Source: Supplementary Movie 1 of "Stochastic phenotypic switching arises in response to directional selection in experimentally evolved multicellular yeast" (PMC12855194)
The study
The authors use budding yeast (Saccharomyces cerevisiae, diploid Y55 background) that became multicellular during laboratory selection for fast settling, and examine variation in the size of individuals within genetically identical populations. The strain filmed, C1W8.1, carries a loss-of-function mutation in ACE2, a gene regulating mother-daughter separation after budding.

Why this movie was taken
To follow live clusters late in a growth cycle. A 24 h culture was transferred into a flow cell filled with fresh YPD medium, clamped at both ends, and imaged with a 10x objective. There are no fluorescent markers. Single panel; the black box, drawn by the authors, marks the region of interest, with part of a multicellular cluster at the upper edge. The printed clock runs from 17:00:00 to 21:56:15 (taken as h:min:s of growth). The stated interval is 15 min, but the file has many more frames and the clock seems to advance in finer steps, so true spacing is unsure. No scale bar is visible in the frames shown.

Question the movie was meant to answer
What happens to the cells of the boxed cluster over these hours?

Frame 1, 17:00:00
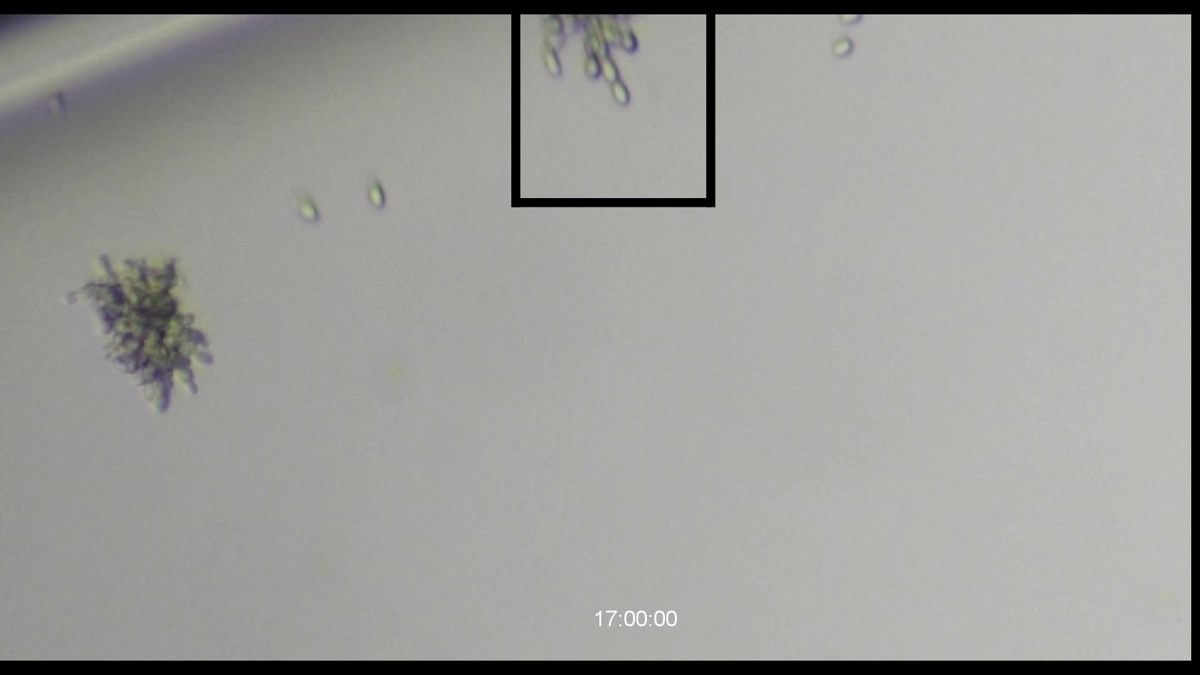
These yeast live as clusters because their daughters stay attached to their mothers after budding. In normal budding yeast, Ace2 enters the daughter nucleus at the end of mitosis and switches on the chitinase Cts1 and glucanases that digest the septum from the daughter side. Without working Ace2, cytokinesis still finishes, but the chitin-rich junction persists. Each round of budding therefore extends a branched family tree, held together by wall-to-wall links that can break under crowding or other mechanical stress.

At 17 h the boxed cluster is intact where it can be seen. Its elongated cells join end to end in short chains, with the newest cells probably at the free tips, though most of its body lies out of view. A second, whole cluster shows the same architecture, a dense core with radiating branches. A few lone cells or very small groups lie nearby, so not every cell belongs to a large cluster; they may have broken off, but their origin was not filmed.

The clamped chamber gives the cells a finite nutrient supply, probably partly spent by now. The test is whether the boxed cells keep budding and stay attached, stop growing, or come away as small propagules. One frame cannot show which cells are still dividing.

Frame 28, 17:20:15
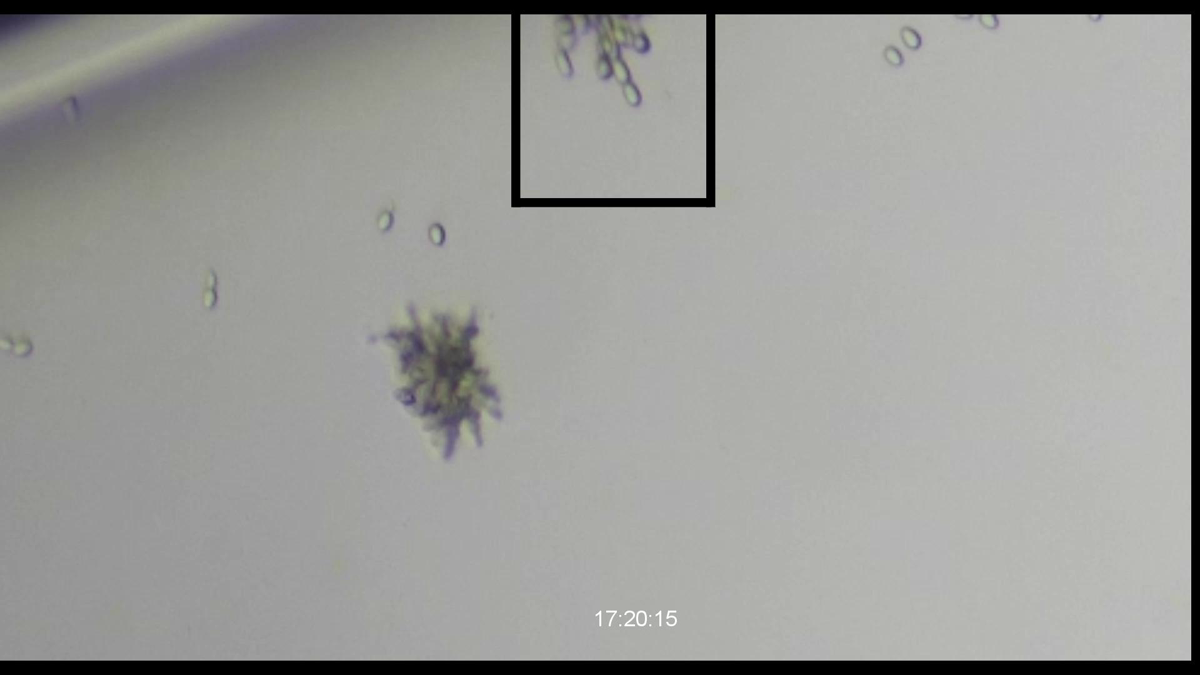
The boxed cluster holds together, with no clear new bud or detachment. Its visible branches keep the same arrangement and shift only slightly as a group. That says little about whether its cells are cycling: in rich medium yeast usually takes about 90 minutes or more per division, and the images are unchanged through 17:13:30, so this is probably one real 15 min step.

The second cluster travels much farther, yet its outline stays recognisable and no branch visibly comes off, so most of its mother-daughter wall links withstand this movement. Yeast cannot swim, so residual flow or settling in the chamber probably carries it. The lone cells drift in the same general direction but less far, and one of them carries a thin extension. The boxed cluster may be resting on the chamber surface.

Two two-cell groups now appear, probably mother-daughter pairs. One is only partly in view, so it is drifting in. The other lies well inside the field, just behind where the second cluster was. Given how far the lone cells moved, it was probably beneath or against that cluster at 17:00, so it could have been hidden there or shed by it. Loose cells here therefore need not come from the boxed cluster.

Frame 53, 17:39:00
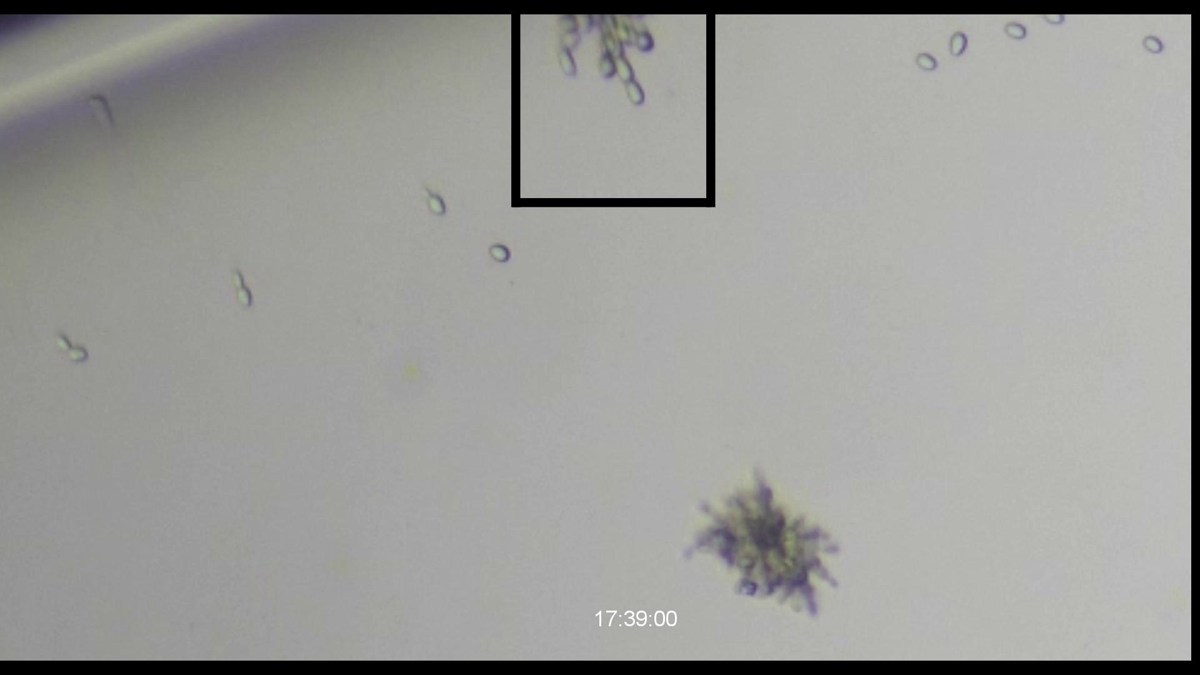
The boxed cells remain attached, and none has visibly budded or come away. Their end-to-end chains keep the same order and shift slightly as a unit. The view again holds still through 17:30:00, so this is probably one more short step, too little to tell slow growth from arrest.

The second cluster has travelled far and turned, presenting a different outline at about the same size. It sheds no visible piece, so its septal links withstand this tumbling as well as the drift. Being moved by the fluid does not by itself break a cluster within this time.

The small groups are a useful comparison. Two-cell groups toward the chamber edge turn and drift without parting, as expected if undigested septum joins mother to daughter. By contrast, two neighbouring cells on the far side of the boxed cluster have moved apart, so they were probably separate cells lying close together rather than an attached pair.

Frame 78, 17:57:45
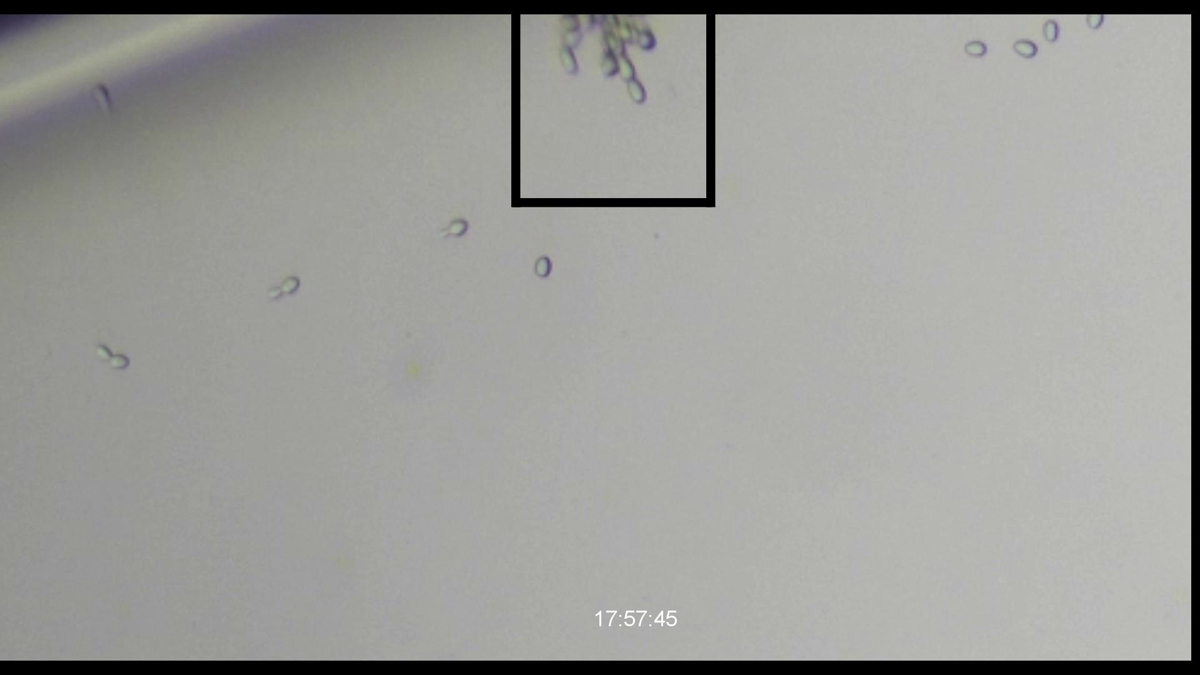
The boxed cluster still holds its chains in the same order, with no cell released and no bud that can be made out. Nearly an hour of clock time has now passed. Yeast dividing at full speed in rich medium would usually show new or visibly larger buds by then, so these cells are probably cycling slowly or not at all. The evidence is still weak, because only a few tips are visible and small buds would be hard to resolve.

The second cluster has left the field, leaving no fragment along its former position. It was probably carried out by the fluid, though its exit falls within one jump after 17:54:45, so whether it stayed whole is unknown.

Three two-cell groups drift away from the chamber edge and turn, yet remain paired, which supports persistent mother-daughter septa. Beyond the boxed cluster, lone cells change spacing as they drift, as expected for unattached cells.

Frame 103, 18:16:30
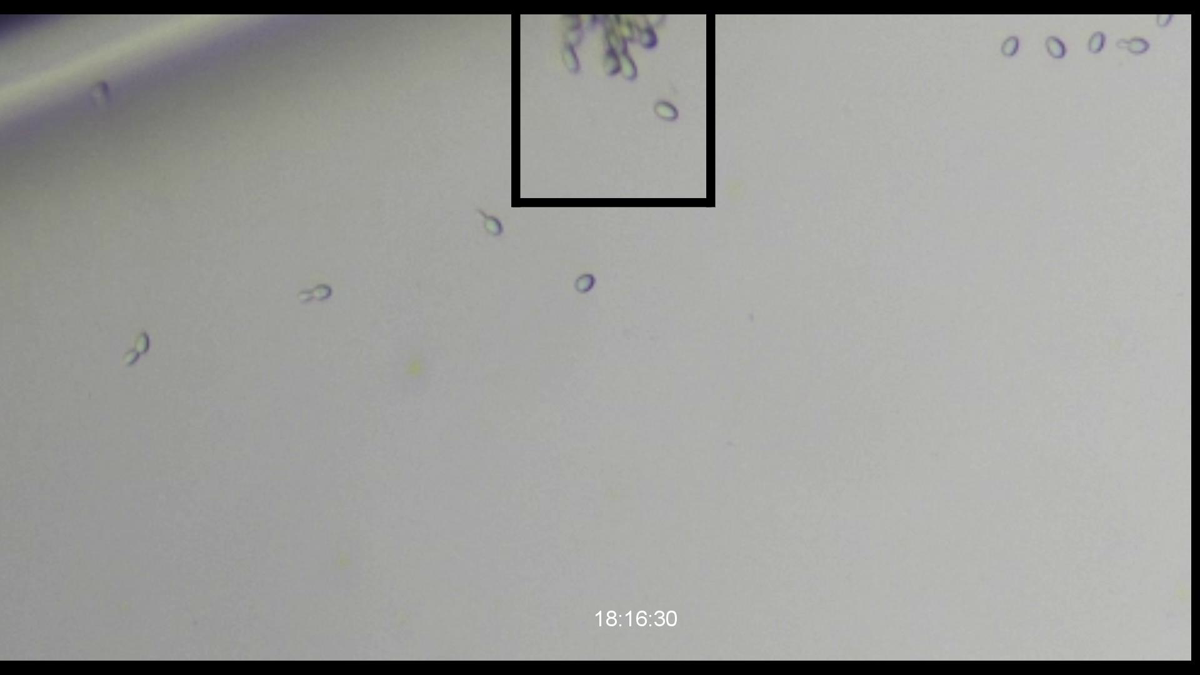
The boxed cluster has released its first visible propagule, a single cell. The last cell of its longest chain, attached through 18:13:30, now lies free a short distance beyond the tip, and its former neighbour has become the chain's end. The gap opens in one image step, so the break itself was not caught.

The freed cell shows no clear bud, and its displacement resembles that of the nearby lone cells, so the same slow flow probably carried it off once the link failed. That link may have weakened gradually, through wall hydrolases that do not depend on Ace2 or through wall ageing, until slight drag parted it. Crowding is a less likely cause, because this tip cell had open space around it.

The other visible chains stay joined, so this is local loss rather than collapse. The outline of another cell now shows at the limit of view beside the cluster's rounded end cell, but it is too incomplete to tell whether it is attached. Two drifting pairs also hold together, but the "pair" nearest the box looks like one cell with a thin appendage, so it may not be an ordinary mother and daughter.

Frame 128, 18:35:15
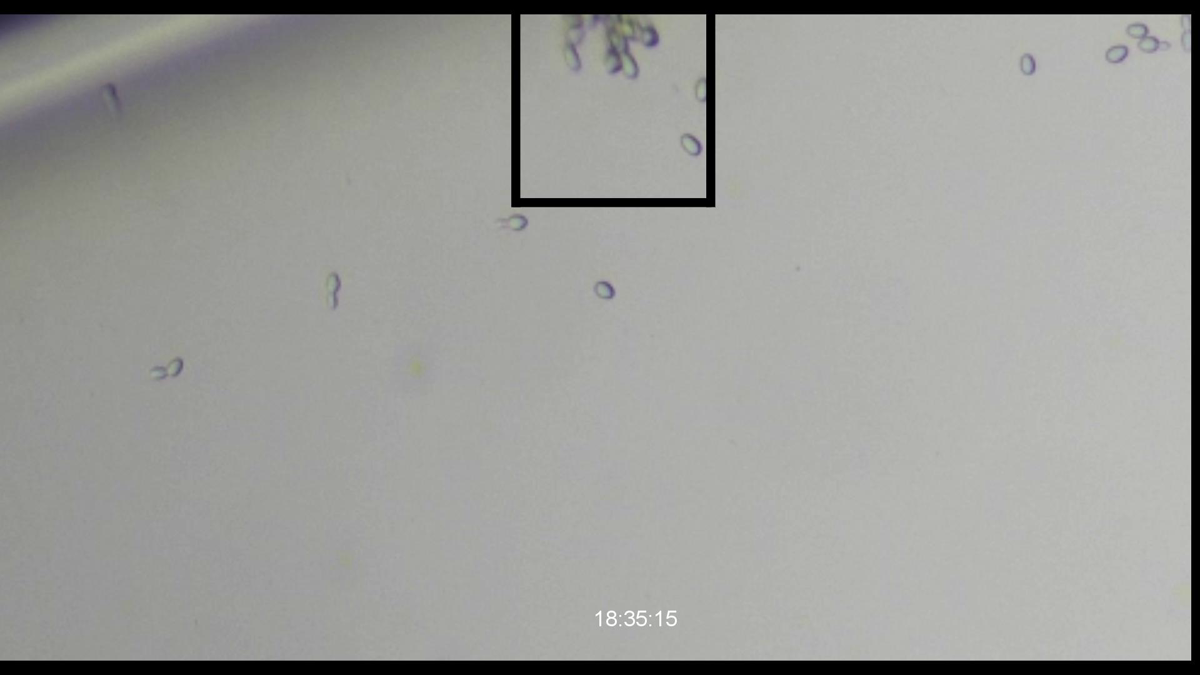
The boxed cluster keeps its remaining visible branches joined, with no further cell lost from their tips and no clear new bud. The propagule released earlier moves farther away with the surrounding fluid, so its separation has lasted. A second lone cell now lies beside it inside the box. It is probably the cell whose outline showed at the limit of view at 18:16, since that outline has gone. No visible branch is missing a cell, so it was either shed by the hidden part of the cluster or simply carried past it. It cannot yet be counted as a second release.

The view stays unchanged through 18:32:15, so this is again one short step, too little to judge growth. The two drifting pairs turn and stay paired, as expected with persistent septa. On the far side, cells that were spaced apart now lie nearly touching, so drift alone can mimic a small cluster. As the cell nearest the box turns, its appendage looks like a narrow, two-walled extension, perhaps a slender bud or leftover wall.

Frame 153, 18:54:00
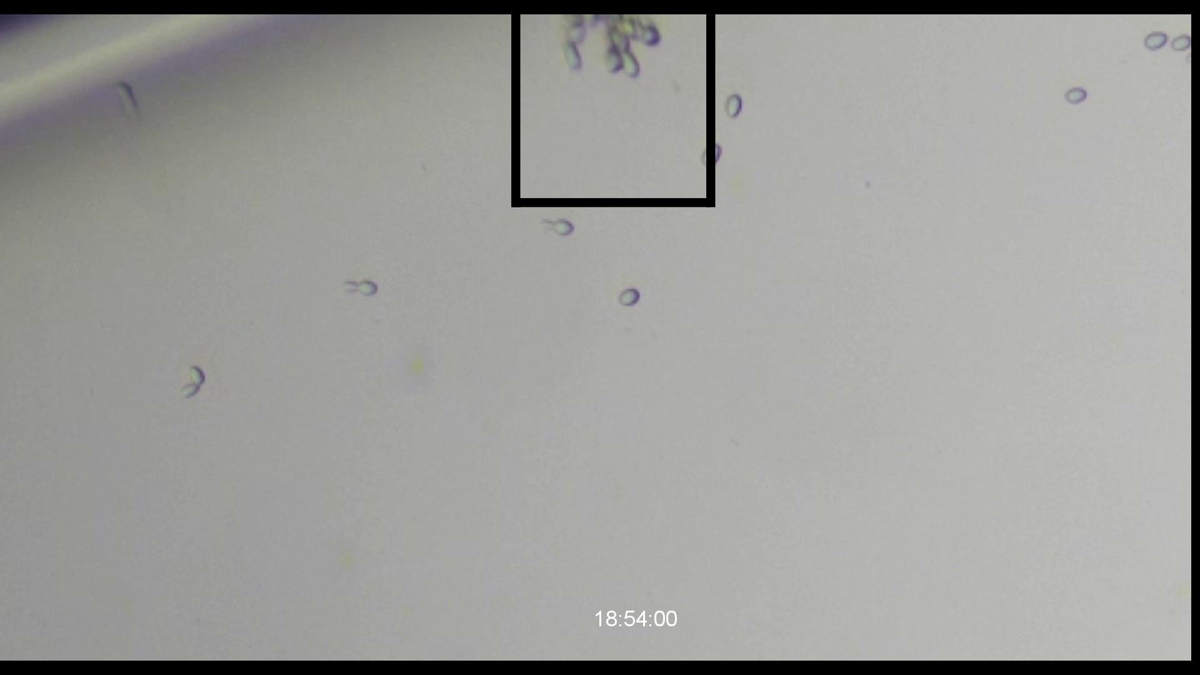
The boxed cluster neither grows visibly nor sheds another cell: its remaining branches keep the same tips and arrangement. Almost two hours of clock time have now passed, enough for about one fast division in rich medium. The absence of any clear new bud therefore strengthens the case that these visible cells cycle slowly or are arrested, although hidden cells and small buds remain untested.

The two lone cells drift out of the box, including the earlier propagule, moving about as far as the unattached cell below. Slow flow thus carries released cells away while the cluster barely shifts, probably because it rests on or sticks to a surface. Loss of a link is enough to disperse a cell here.

Both pairs turn and stay joined. One now shows its partner only as a faint two-walled extension, so the similar "appendage" on the cell nearest the box may simply be a tilted or defocused attached cell, weakening the earlier single-cell reading.

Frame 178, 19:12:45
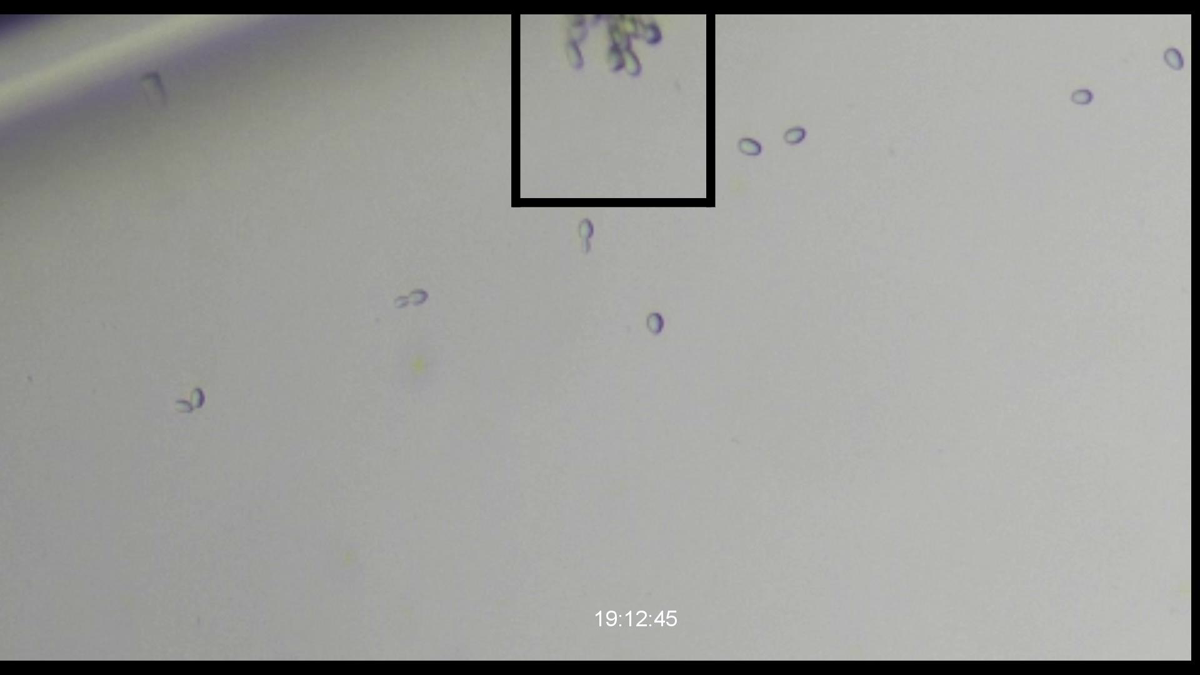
The boxed cluster neither grows visibly nor releases another cell: its branches end in the same tip cells and shift only slightly together. More than two hours on, none of these visible tips has gained a clear bud, so the cells that stay attached are still probably quiescent or cycling slowly, although small buds could be missed.

The two lone cells just outside the box, one of them probably the earlier propagule, turn and drift farther from the cluster. They remain separate, and nothing suggests rejoining, as expected when clusters grow by incomplete separation rather than by cells sticking together.

Two drifting pairs turn yet stay joined, further support for a persistent septum. The cell nearest the box swings about a quarter turn and carries its narrow extension with it, so that structure is physically attached. It still looks narrower than the body, which keeps a slender bud or leftover wall plausible alongside a defocused partner cell.

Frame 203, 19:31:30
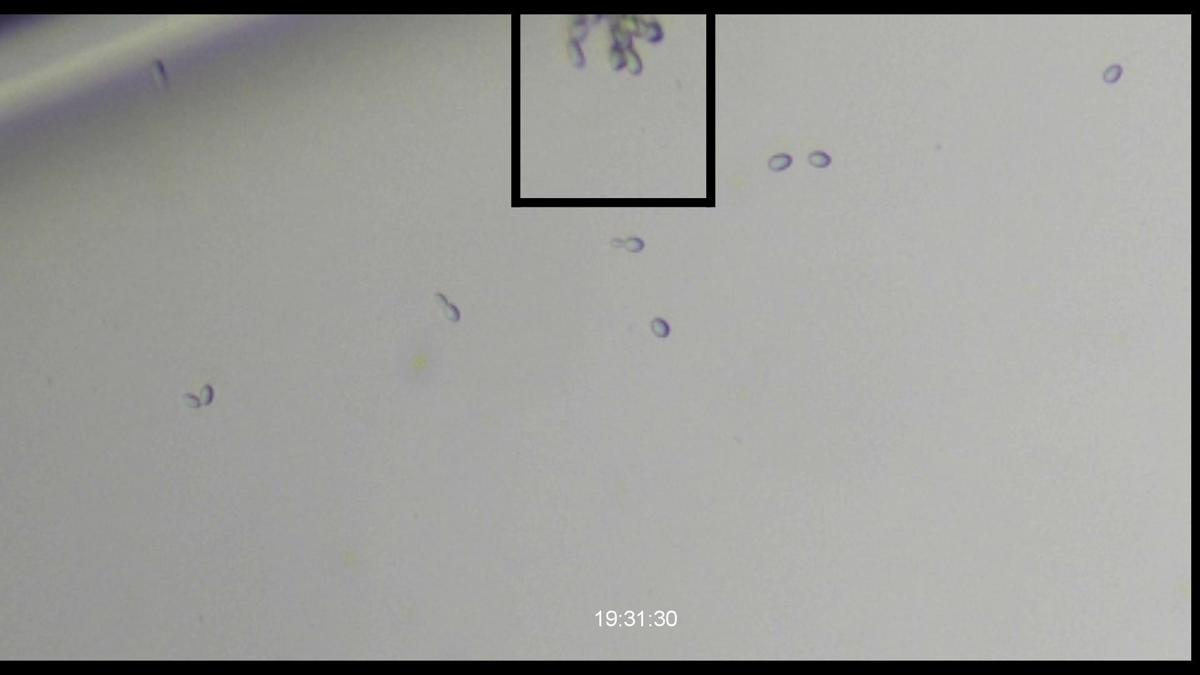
The boxed cluster keeps its attached cells. Its visible chains end in the same tips, shift only slightly together, and show no clear new bud. The drifting cells change position in just one step, after 19:28:30, so this interval adds little to the case for slow or arrested division.

The cell nearest the box swings about another quarter turn, and its extension turns with it at roughly the same length. It has shown no obvious growth since about 18:35, whereas an active bud would usually enlarge over that time. A stalled bud, persistent wall or tilted partner therefore now seems more likely than a growing bud. One of the drifting pairs, once turned, presents a similar narrow extension, which favours a tilted or defocused attached cell in both.

The two lone cells beside the box remain separate and move farther away, while the single cell below barely shifts. It probably sits in slower fluid, perhaps nearer a surface, so travel distance alone does not tell us whether a cell is attached.

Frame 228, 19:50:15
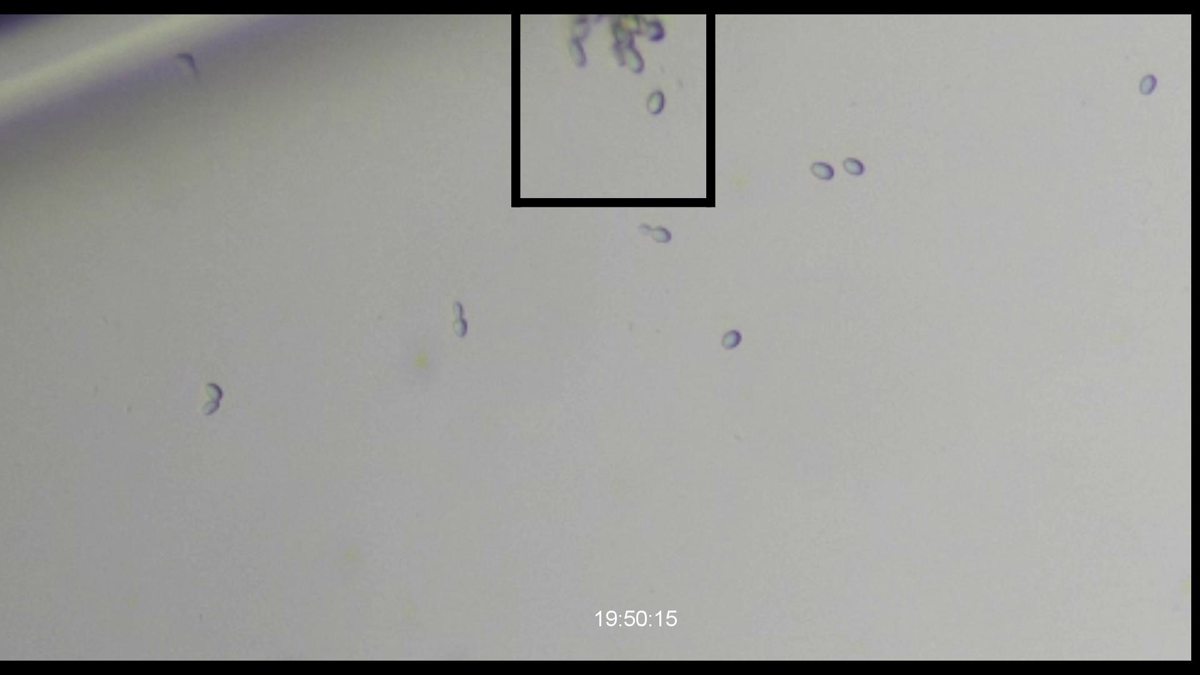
The boxed cluster sheds a second single-cell propagule, and this time its site is visible too. The rounded end cell of the short chain beside the longest branch, attached in every image through 19:47:15, is missing, and an unbudded-looking cell of ordinary size lies free just beyond the branch tips. Where the end cell sat, only a fainter, narrower cell remains, probably one it had partly hidden. The neighbouring chains keep their tip cells, so this is again loss of one terminal cell through failure of one wall link. The break fell between two images, but the simplest reading is that the missing cell is the free one.

Two terminal cells have now come off different chains, so single-cell shedding is repeated here. Unlike the first, this cell lay against a neighbouring branch in the image, so pressure from its neighbour could have strained the link, as could drag or wall ageing. The attached cells show no clear new bud.

The two drifting pairs turn and stay joined. In the one nearer the box, the former narrow extension now looks broader, which favours a tilted partner over a slender bud. The cell nearest the box keeps its extension, still narrow.

The single cell below now moves farthest, so my suggestion that it sat in slower fluid looks wrong; the flow is probably uneven over time.

